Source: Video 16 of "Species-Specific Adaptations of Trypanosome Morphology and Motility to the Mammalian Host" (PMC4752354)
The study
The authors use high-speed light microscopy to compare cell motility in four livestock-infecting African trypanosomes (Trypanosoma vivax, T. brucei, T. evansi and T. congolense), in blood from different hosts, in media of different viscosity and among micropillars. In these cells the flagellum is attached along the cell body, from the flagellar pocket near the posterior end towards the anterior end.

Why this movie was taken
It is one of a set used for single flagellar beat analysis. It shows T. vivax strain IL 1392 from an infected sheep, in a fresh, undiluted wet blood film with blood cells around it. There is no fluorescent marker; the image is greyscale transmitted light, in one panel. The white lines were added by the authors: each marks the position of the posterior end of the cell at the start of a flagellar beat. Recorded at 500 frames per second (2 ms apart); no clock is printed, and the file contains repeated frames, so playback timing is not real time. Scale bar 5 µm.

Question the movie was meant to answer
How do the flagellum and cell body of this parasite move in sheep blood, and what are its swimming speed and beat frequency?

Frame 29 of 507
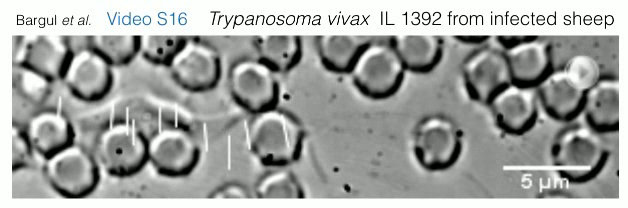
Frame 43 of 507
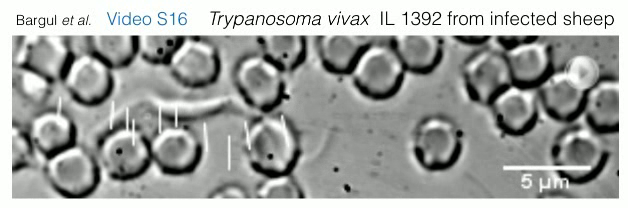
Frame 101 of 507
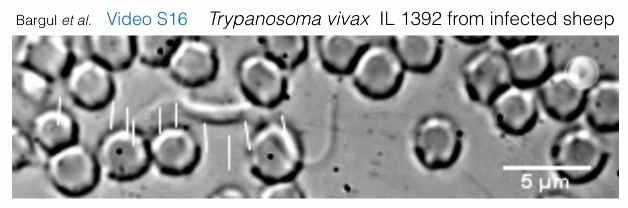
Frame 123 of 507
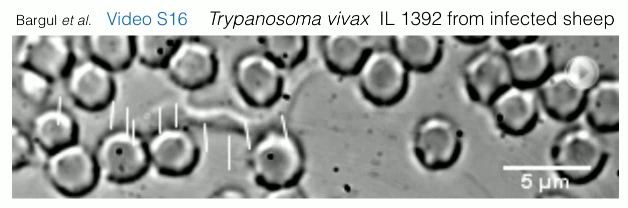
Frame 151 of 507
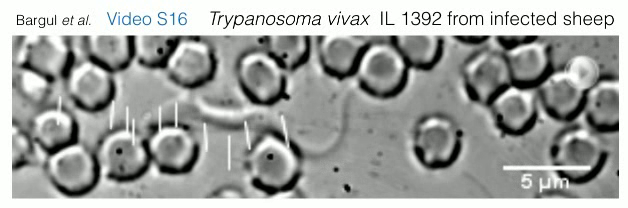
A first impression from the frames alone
The parasite leaves a lasting open channel between two red cells that began in contact. At frame 15 the two red cells touch. By about 123 they are clearly apart, with the upper one displaced away from the path and the lower one pushed to the other side. At 315 and later, with the anterior half well past, a gap of very roughly 2 µm by the scale bar remains, and it persists to the end. Fixed dark specks show that the field itself did not drift. Earlier notes stressed elastic recoil, but the net effect here is not reversed. Inference: repeated lateral flagellar loading separates weakly adhering cells, and plasma friction leaves them apart, so a trypanosome could remodel crowded blood and ease the way for its own thick body.

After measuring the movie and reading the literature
Swimming parasite pushes two blood cells apart
A trypanosome wriggling between two touching red blood cells pushes them a few micrometres apart and they have not closed up when filming stops, but the gap is already narrowing slightly and other gaps along its route shrink, so no lasting channel is shown.

What fails first: this movie cannot show a lasting channel. The parasite's rear leaves the gap at about frames 421-440 and the file is frozen from about 472, so the empty gap is watched for well under 0.1 s. In that time it narrows by about 8%. Of the four cell pairs flanking the track, two widened and two narrowed, and the displaced upper cell was driven closer to its upper neighbour. Cells are reshuffled; a tunnel is not built. Whether the opening helps the thick body or later swimmers was not tested.

What holds: the one touching pair that the parasite crosses (1 of 1) is really pushed apart. The centres move from 59 to 97 px, one cell up and one down, stepwise as flagellum and body swing between them (kymograph by eye). Five of five pairs away from the gap stay within 0.1 µm, so drift is not the cause. The dark specks are weak evidence against drift, since at least one stays still while a cell moves beneath it.

The size is uncertain. Fig 4 puts all panels under one ruler, and by it the S16 field is about 57 µm wide; the printed movie bar makes it about 35 µm. If the ruler holds, the shift is about 3.6 µm rather than 2.2 µm, and red cells regain an ordinary size.

Repeats: one of four other movies clearly. In S11 a T. brucei cell parts a touching pair and backs out; the gap of about 3 µm then stays open for about 1.3 s, fluctuating without net closing. S9 shows parting, but the parasite remains close. S8 shows nothing beyond the changes of far cells. S15 offers no passage between cells.

The simplest reading is that loosely touching cells are pushed aside and return slowly or not at all. Weak adhesion and drag are inferred, not measured. Slow closure in S16 is a live alternative that a longer recording would decide.

The source paper uses this movie for speed and beat frequency. Fig 4I is one early still with later outlines drawn on it, in which the pair still touches, so the displacement is invisible there. Figs 1, 3 and 6 do not show it. Heddergott and colleagues already reported that trypanosomes readily displace red cells without deforming them. What is left is a small measured case, one pair in each of two movies, of displacement not fully undone over tens of milliseconds to about a second. It is real, modest and physically expected.

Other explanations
1) Slow elastic or flow-driven closure after passage: now a serious rival for S16. The edge gap shrinks 2.7 px in about 70 ms; at a constant rate it would close in roughly a second, though a decelerating settling is equally possible. The frozen tail prevents a decision. S11 argues against it in that film (different species and host). About 35-40% for S16.
2) Global drift or film spreading: rejected for S16 (5 of 5 far pairs still, two cells moving in opposite directions), about 2%. Not rejected for S8, where far pairs changed by up to 9 px.
3) Path remodelling that eases passage of the thick body or of followers: no test possible here. Only 5 of the posterior marks could be detected automatically, so beat-by-beat speed against gap width was not tested. Under 5% as a shown effect.
4) Dark defocus rings mimicking contact: could shift edges a few px, not 38 px of centre distance.

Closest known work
Nearest: PMC3499580 (Heddergott et al. 2012, opened by keyword passages): 'RBC can be readily displaced by trypanosomes' but not deformed, with Video S1. Same: trypanosomes push red cells aside mechanically. Left as new: only a measured case (one T. vivax pair, one T. brucei pair) showing that the displacement is not fully reversed over about 0.07 s and about 1.3 s. 
PMC6759355 (Doro et al. 2019, opened by keywords): T. carassii among red cells in fish; no lasting gaps in the passages returned. 
PMC7987620 (Kruger et al. 2021, opened by keywords): T. brucei in crowded layers without red cells; cells slide between neighbours. 
PMC4884851 (opening of abstract only): T. vivax adhesion to sheep red cells. Searches for path clearing gave nothing closer.

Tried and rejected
Small-template speck tracking failed where red cells crossed the specks. My earlier statement that the S16 gap is flat at the end came from integer-pixel argmins; the finer edge measure contradicts it and it is withdrawn. S8 counted earlier as slight widening: withdrawn, since far pairs vary as much. S11 trackers are weak during the passage (Up 0.64, Lo 0.62, UpR 0.30; a control pair ctlA-ctlB wandered up to 10.6 px with a weak match of 0.67 for ctlB; the two other control pairs changed by 1 px or less), so S11 rests on images and edge profiles. Frames 472-507 rejected as evidence because they are frozen. The posterior-mark speed pattern is withdrawn: only 5 marks detected automatically.

